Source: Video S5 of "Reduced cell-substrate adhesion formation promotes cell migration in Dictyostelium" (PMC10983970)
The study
The authors use the soil amoeba Dictyostelium discoideum, a non-animal, to ask how single crawling cells form and regulate attachments to the surface beneath them. They focus on PaxillinB, the amoeba's homologue of the animal focal adhesion scaffold protein Paxillin.

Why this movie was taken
It is part of the basic description of where PaxillinB sits in the cell relative to other adhesion protein homologues. The cell lacks its own PaxillinB gene (paxB-) and expresses GFP-tagged PaxillinB together with mApple-tagged VinculinB, a homologue of Vinculin. Left panel: GFP:PaxillinB, in grey. Middle: mApple:VinculinB, in grey. Right: merge of the two (GFP appears green; the mApple colour is not stated). Spinning disc confocal imaging of a cell in development buffer on a glass-bottom dish, one image every 3 s for 3 min, played at 10 frames per second. Scale bar 5 µm. A yellow arrowhead was added by the authors. No clock is visible in the frames supplied.

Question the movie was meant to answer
Where are PaxillinB and VinculinB found in a moving cell, and how do their distributions compare over time?

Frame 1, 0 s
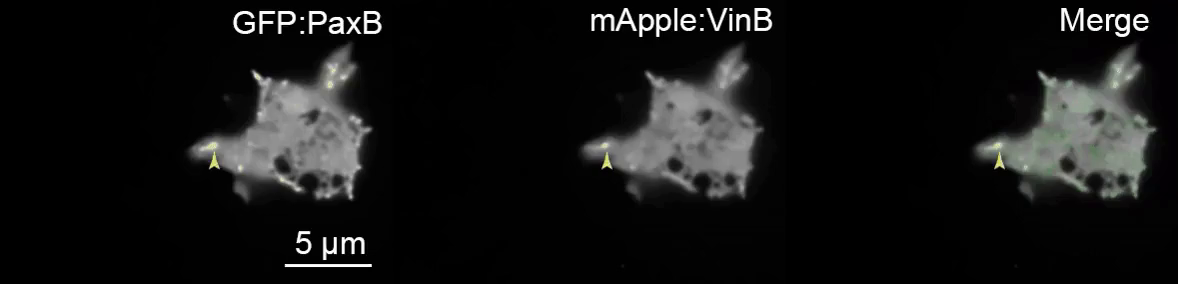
This Dictyostelium cell is gripping the glass at many small sites around its edge while holding several protrusions out at once, a spread state in which no single front can yet be named. Crawling amoebae push protrusions out by actin assembly, anchor them briefly and then release them. In animal cells, Paxillin is a scaffold and Vinculin reinforces the talin-actin link beneath integrins. Dictyostelium has no canonical integrins, but it has talins and integrin-beta-like Sib proteins, so similar attachments are plausible. Because the cell lacks native PaxillinB, all of its PaxillinB carries GFP, and the movie can test whether VinculinB occupies the same sites as they form and disappear.

PaxillinB is already concentrated in compact spots within the protrusions, including the arrowed one, and in spots and short streaks along the cell margin, above a substantial cytosolic pool. VinculinB is enriched at several of the same places, including the arrowed spot, but stands out less from its cytosolic pool, so a smaller fraction is probably recruited. Both proteins are excluded from round compartments, probably endosomes or contractile vacuole bladders. One frame cannot show whether the spots are fixed to the substrate; they would need to hold still while the cell moves. Thin, folded edges could also brighten both signals.

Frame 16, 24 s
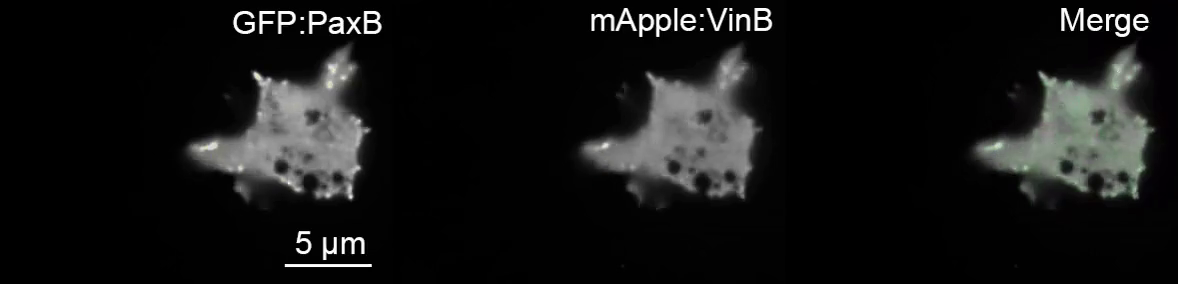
The cell is widening one protrusion around an attachment that stays put, while its body remains spread with little net movement. PaxillinB at the previously arrowed site keeps its position as a streak along the protrusion, whose tip creeps outward by a fraction of a micrometre and whose flank fills out. VinculinB remains enriched at the same site, though still less sharply. Holding still while the surrounding edge moves is what a substrate attachment should do, but this is a very weak test: the opening image was held, so only one 3 s imaging interval separates the two states. Actin assembly probably drives the widening.

Along the margin beside the large vacuoles, a continuous band containing both proteins has thinned, leaving small spots that are clearest for PaxillinB. Either attachments there have partly disassembled or a folded edge has flattened; the matching loss of both signals, within about 3 s, fits a flattening edge at least as well. A faint, thin sheet is also spreading just beyond this margin.

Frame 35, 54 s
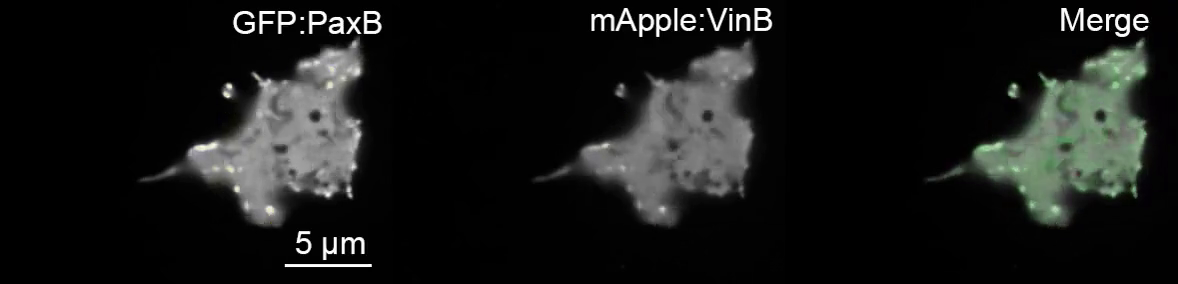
The cell is spreading along the glass on three sides and building new PaxillinB-rich contacts as it goes. The thin sheet beside the vacuoles has filled out into a lobe with a bright PaxillinB spot near its tip, while a line of spots occupies the margin leading to the older protrusion, which broadens too. On the far side of the body, the spotted protrusion present since the start fans out to roughly twice its area around a PaxillinB spot that does not move. The older streak keeps its inner end in place and lengthens slightly outward as cytoplasm spreads beside it, strengthening the case for a substrate attachment. VinculinB marks the streak, the lobe's spot and most of the other PaxillinB spots, but at lower contrast, and a minority show no clear enrichment.

A fine process about 2 µm long now projects from the older protrusion. Nothing withdrew from that place within the focal plane, so a filopodium, or one settling onto the glass, is likelier than a retraction fibre. Paired spots beyond the body, where faint signal existed earlier, contain both proteins; they could be a protrusion touching down out of plane or membrane left behind. Large vacuoles have shrunk or left focus.

All this took only about 12–15 s of imaging, because one image was held from about 30 s; the momentary return to the opening shape near 28 s is a repeated image, not a retraction.

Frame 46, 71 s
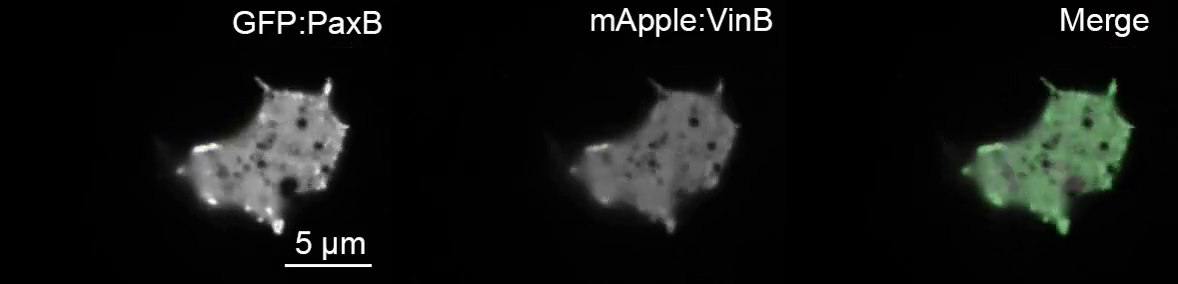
The cell is withdrawing one protrusion while spreading on the opposite side, so a front and a rear may be emerging. The far protrusion holds its breadth until about 60 s, then collapses to a short spike by 71 s, probably pulled in by myosin II contraction. A PaxillinB spot at its base barely moves throughout, now sitting in the spike. A spot that holds while the edge retracts past it strongly supports a substrate attachment. VinculinB is also enriched in the spike, but less so; folded membrane probably brightens both.

On the other side, the older streak stays put and retains both proteins. The notch between it and the newer lobe fills with cytoplasm bordered by PaxillinB spots, although the lobe itself narrows to a bright tip and the fine process almost disappears.

Inside, winding spaces lacking both proteins widen, then give way to rounded compartments, including one large vacuole. This suggests contractile vacuole tubules feeding a bladder. The paired outside spots vanish around 63 s.

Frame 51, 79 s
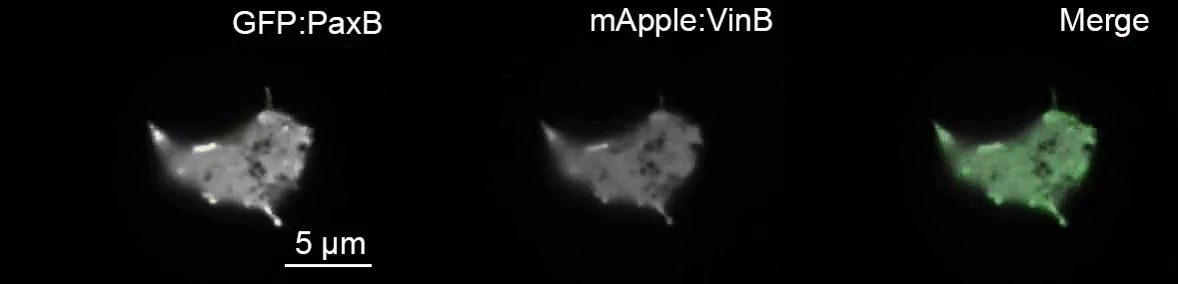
The cell now polarises: its far side retracts as a new protrusion forms beside the older streak, making the earlier tentative front and rear clearer. The rear spike that had held through the collapse loses its attachment by about 74 s, leaving a speck that soon vanishes with both proteins. The margin then draws in across the whole far side, probably under myosin II contraction.

The streak holds still throughout. The narrowed lobe's PaxillinB-rich tip also stays nearly fixed while the body withdraws, stretching its stalk into what looks like a retraction fibre; VinculinB there is weaker.

At the front, a spot of both proteins appears apart from the body at 74 s, then cytoplasm fills in behind it. The protrusion probably descended from above the focal plane and touched the glass, recruiting both proteins at its tip.

The large vacuole disappears by 73 s, consistent with contractile vacuole discharge, although loss of focus is possible.

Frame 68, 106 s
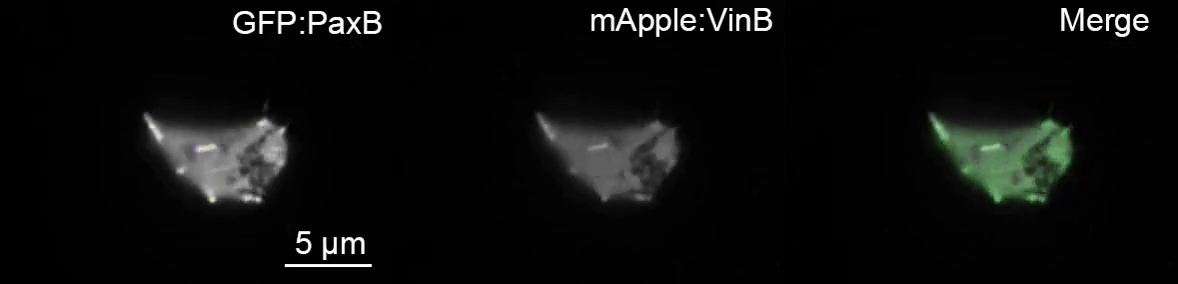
The cell carries its polarisation through: the rear lets go and pulls in while front contacts hold. The stalked PaxillinB-rich tip draws inward and has detached by 82 s, leaving spots at the stalk's former base, and the rear margin draws in by about 1.5 µm within roughly 9 s of imaging. Pulling by myosin II probably breaks this weakened attachment. The apparent pause from 82 to 104 s is a single image held for the arrowhead, not stalling.

At the front, the arrowed contact keeps its inner end fixed while its tip moves outward, turning a spot into a streak enriched in both proteins. The older streak also stays put, as do two margin spots, while cytoplasm spreads past it. It now lies beneath flat cytoplasm, so a folded edge cannot explain its PaxillinB and VinculinB. VinculinB remains fainter at the spots.

Dark, winding spaces crowd into the shrinking rear, where the contractile vacuole gathers in other migrating Dictyostelium (PMC9344532); that is their likeliest identity, though part of the underside may have lifted.

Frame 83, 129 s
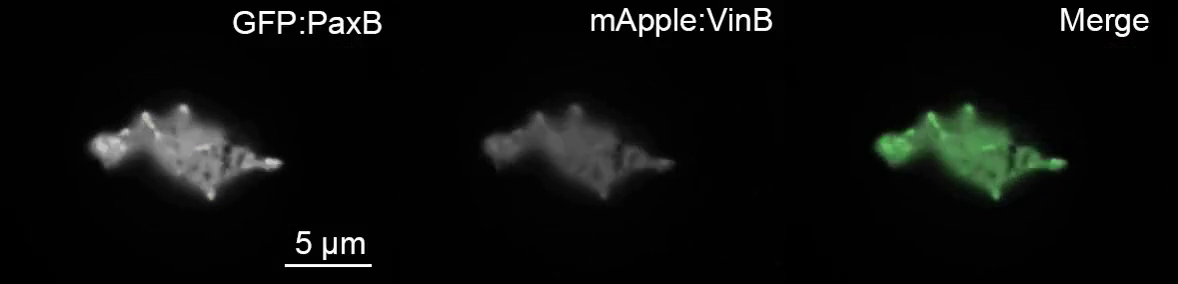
The cell finishes one rear withdrawal and then spreads again on three sides, so the polarity described at 106 s was short-lived. By about 117 s the rear has narrowed and two contacts on its margin have gone, probably released under myosin II tension. A small spot of both proteins at the remaining rear tip stays put, looks separate from the body from about 118 s, then lengthens and rejoins it by 129 s. A link above the focal plane probably persisted, and cytoplasm flowed back over this anchor.

Beyond the front streak, a faint patch appears apart from the body at 120 s and joins it by about 125 s as a broad lobe, repeating the earlier touchdown pattern. A smaller protrusion arises nearby. PaxillinB marks the lobe with bright, uneven patches; VinculinB is more diffuse.

The front streak, the pointed margin contact and the oldest streak all hold position, but their composition diverges. VinculinB fades to near cytosolic level along the oldest streak and at the inner end of the front streak, while PaxillinB still marks both. The front streak's outer end keeps both proteins, so overall dimming alone does not explain this local loss. Contacts now lying under the cell body are probably shedding VinculinB before PaxillinB, perhaps as they mature or lose load.

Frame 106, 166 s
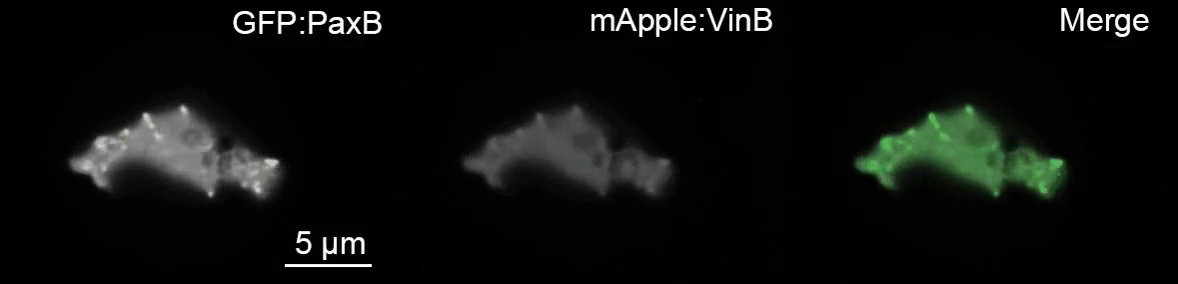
The cell is spreading in two opposite directions at once, so its former rear now behaves as a second front and net movement stays small. By 136 s cytoplasm swells around the anchor that survived the rear withdrawal, forming a broad lobe joined to the body by a vacuole-crowded neck. By 142 s the opposite lobe pushes outward and forks, probably by actin assembly. The image was held between 142 and 164 s, so the apparent pause is not a real arrest.

Both lobes gain several PaxillinB spots, suggesting that new contacts form as membrane settles on the glass, though folds could add signal. VinculinB is enriched at the regrown lobe's outer corner but is more diffuse elsewhere.

The arrowed spot, the front streak and the pointed margin contacts hold as the lobes reshape; VinculinB is clear at the streak's outer end but barely above cytosol at its inner end, where PaxillinB persists. The oldest streak, present since the first image and now close to the neck because the body has moved past it, keeps its place but shortens to a PaxillinB remnant beside a rounded compartment. Loss from a fixed site, with no edge pulling past it, is consistent with disassembly in place.

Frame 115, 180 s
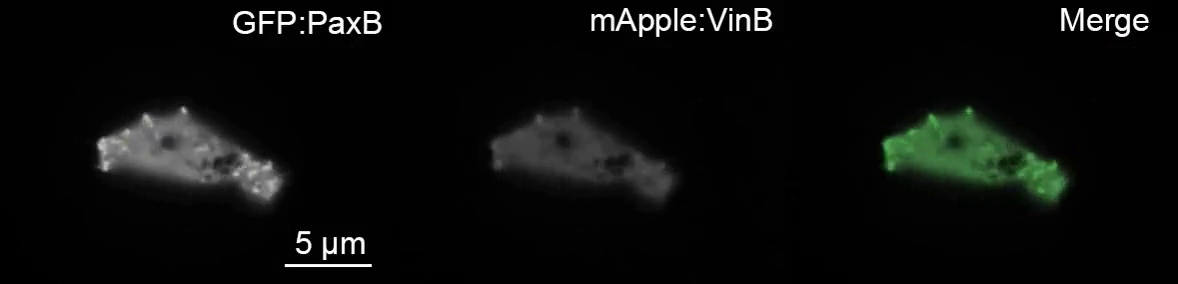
The cell abandons the forked lobe, leaving the regrown lobe on its opposite side as the likelier front, although that lobe's edge has hardly advanced yet. The fork narrows to a point by 177 s, then its tip snaps back by about 1.3 µm within one 3 s image interval, probably as the outermost contacts fail under myosin II tension. The new blunt edge stops at PaxillinB spots already present further in, as expected if they are surviving anchors. VinculinB also marks this edge, though folded membrane may brighten both.

The pointed margin contact beside the neck lets go: its spot fades between 169 and 172 s as the point it held out draws in by about 0.7 µm and the margin straightens. It had held for about two minutes of imaging, so this is release with the edge, not fading in place. By contrast, the remnant of the oldest streak loses its distinct outline by about 171 s beneath the body, with no edge near it. The front streak's outer end and its neighbouring margin contact hold, while its inner end dims without sliding as a round compartment arrives beside it. The regrown lobe keeps many PaxillinB spots; about half have a local VinculinB peak, and elsewhere VinculinB is diffuse.

That compartment excludes both proteins and may be a contractile vacuole bladder.

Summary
This Dictyostelium cell crawls by pushing out protrusions, gripping the glass at small PaxillinB-rich contacts, then releasing some and pulling in. Actin assembly and myosin II contraction probably supply the forces, though neither is labelled. At 0 s the cell is broadly spread, and by 54 s it extends on three sides around contacts that stay put. From about 60 to 82 s one side collapses and its rear attachments let go, while contacts on the opposite side hold. By 129 s the cell spreads again on three sides, partly by cytoplasm refilling around a surviving rear anchor. That former rear becomes a second front by 166 s, and at 177–180 s the opposing forked lobe snaps back. The cell's centre shifts about 6 µm overall; its in-plane area falls from about 50 to 24 µm² near 118 s and recovers to about 36 µm². Some contacts fail during retraction, while others fade in place. Label times are distorted: four images are held and the opening one is repeated near 28 s, so real intervals come from counting distinct images, 3 s apart.

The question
The movie answers this well for location, less so for dynamics. PaxillinB occupies the cytosol and many compact spots and streaks, at protrusion tips, along margins and beneath flat cytoplasm. VinculinB shares many of these sites, including the arrowed spot at 0 s, the streak at 54 and 79 s and the edge contacts at 129 s, but stands out less from its cytosolic pool. Roughly 60–70% of PaxillinB spots show a local VinculinB peak early on, and about half do late, including in the regrown lobe at 180 s. VinculinB's cytosolic signal drops by over half, against under a fifth for PaxillinB, probably from bleaching, which could hide weak enrichment. Folds may add signal at edges, and one cell without a volume marker cannot establish recruitment order.

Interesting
1. Contacts differ in composition over time. By 129 s VinculinB has faded from the oldest streak and from the front streak's inner end while PaxillinB remains, though the front streak's outer end keeps both. In a separate study, PaxillinB contacts with VinculinB lasted longer and disassembled more slowly (PMC12505270), so VinculinB loss might precede disassembly. My confidence is moderate, as it rests on two contacts in one dimming channel. TIRF with a cytosolic reference and swapped fluorophores would test this.

2. Contacts seem to end in two ways: release with the retracting edge (the rear at 74–82 s, the neck contact by 172 s) and fading in place (the oldest streak, gone by about 171 s). Counted in images, that streak lasted at least 140 s and the neck contact about 120 s, near the 98–117 s averages reported for PaxillinB foci in other Dictyostelium work (PMC11720917). I am moderately confident, since focus could drift. TIRF or interference reflection imaging, combined with myosin II inhibition, could separate turnover from force-driven release.

3. A surviving rear anchor precedes regrowth there (118–166 s). Residual contacts might guide the next protrusion, saving the cell from building new grip. My confidence is low, as this is one event. Tracking many cells with an actin marker and laser-ablating such anchors would test causation.

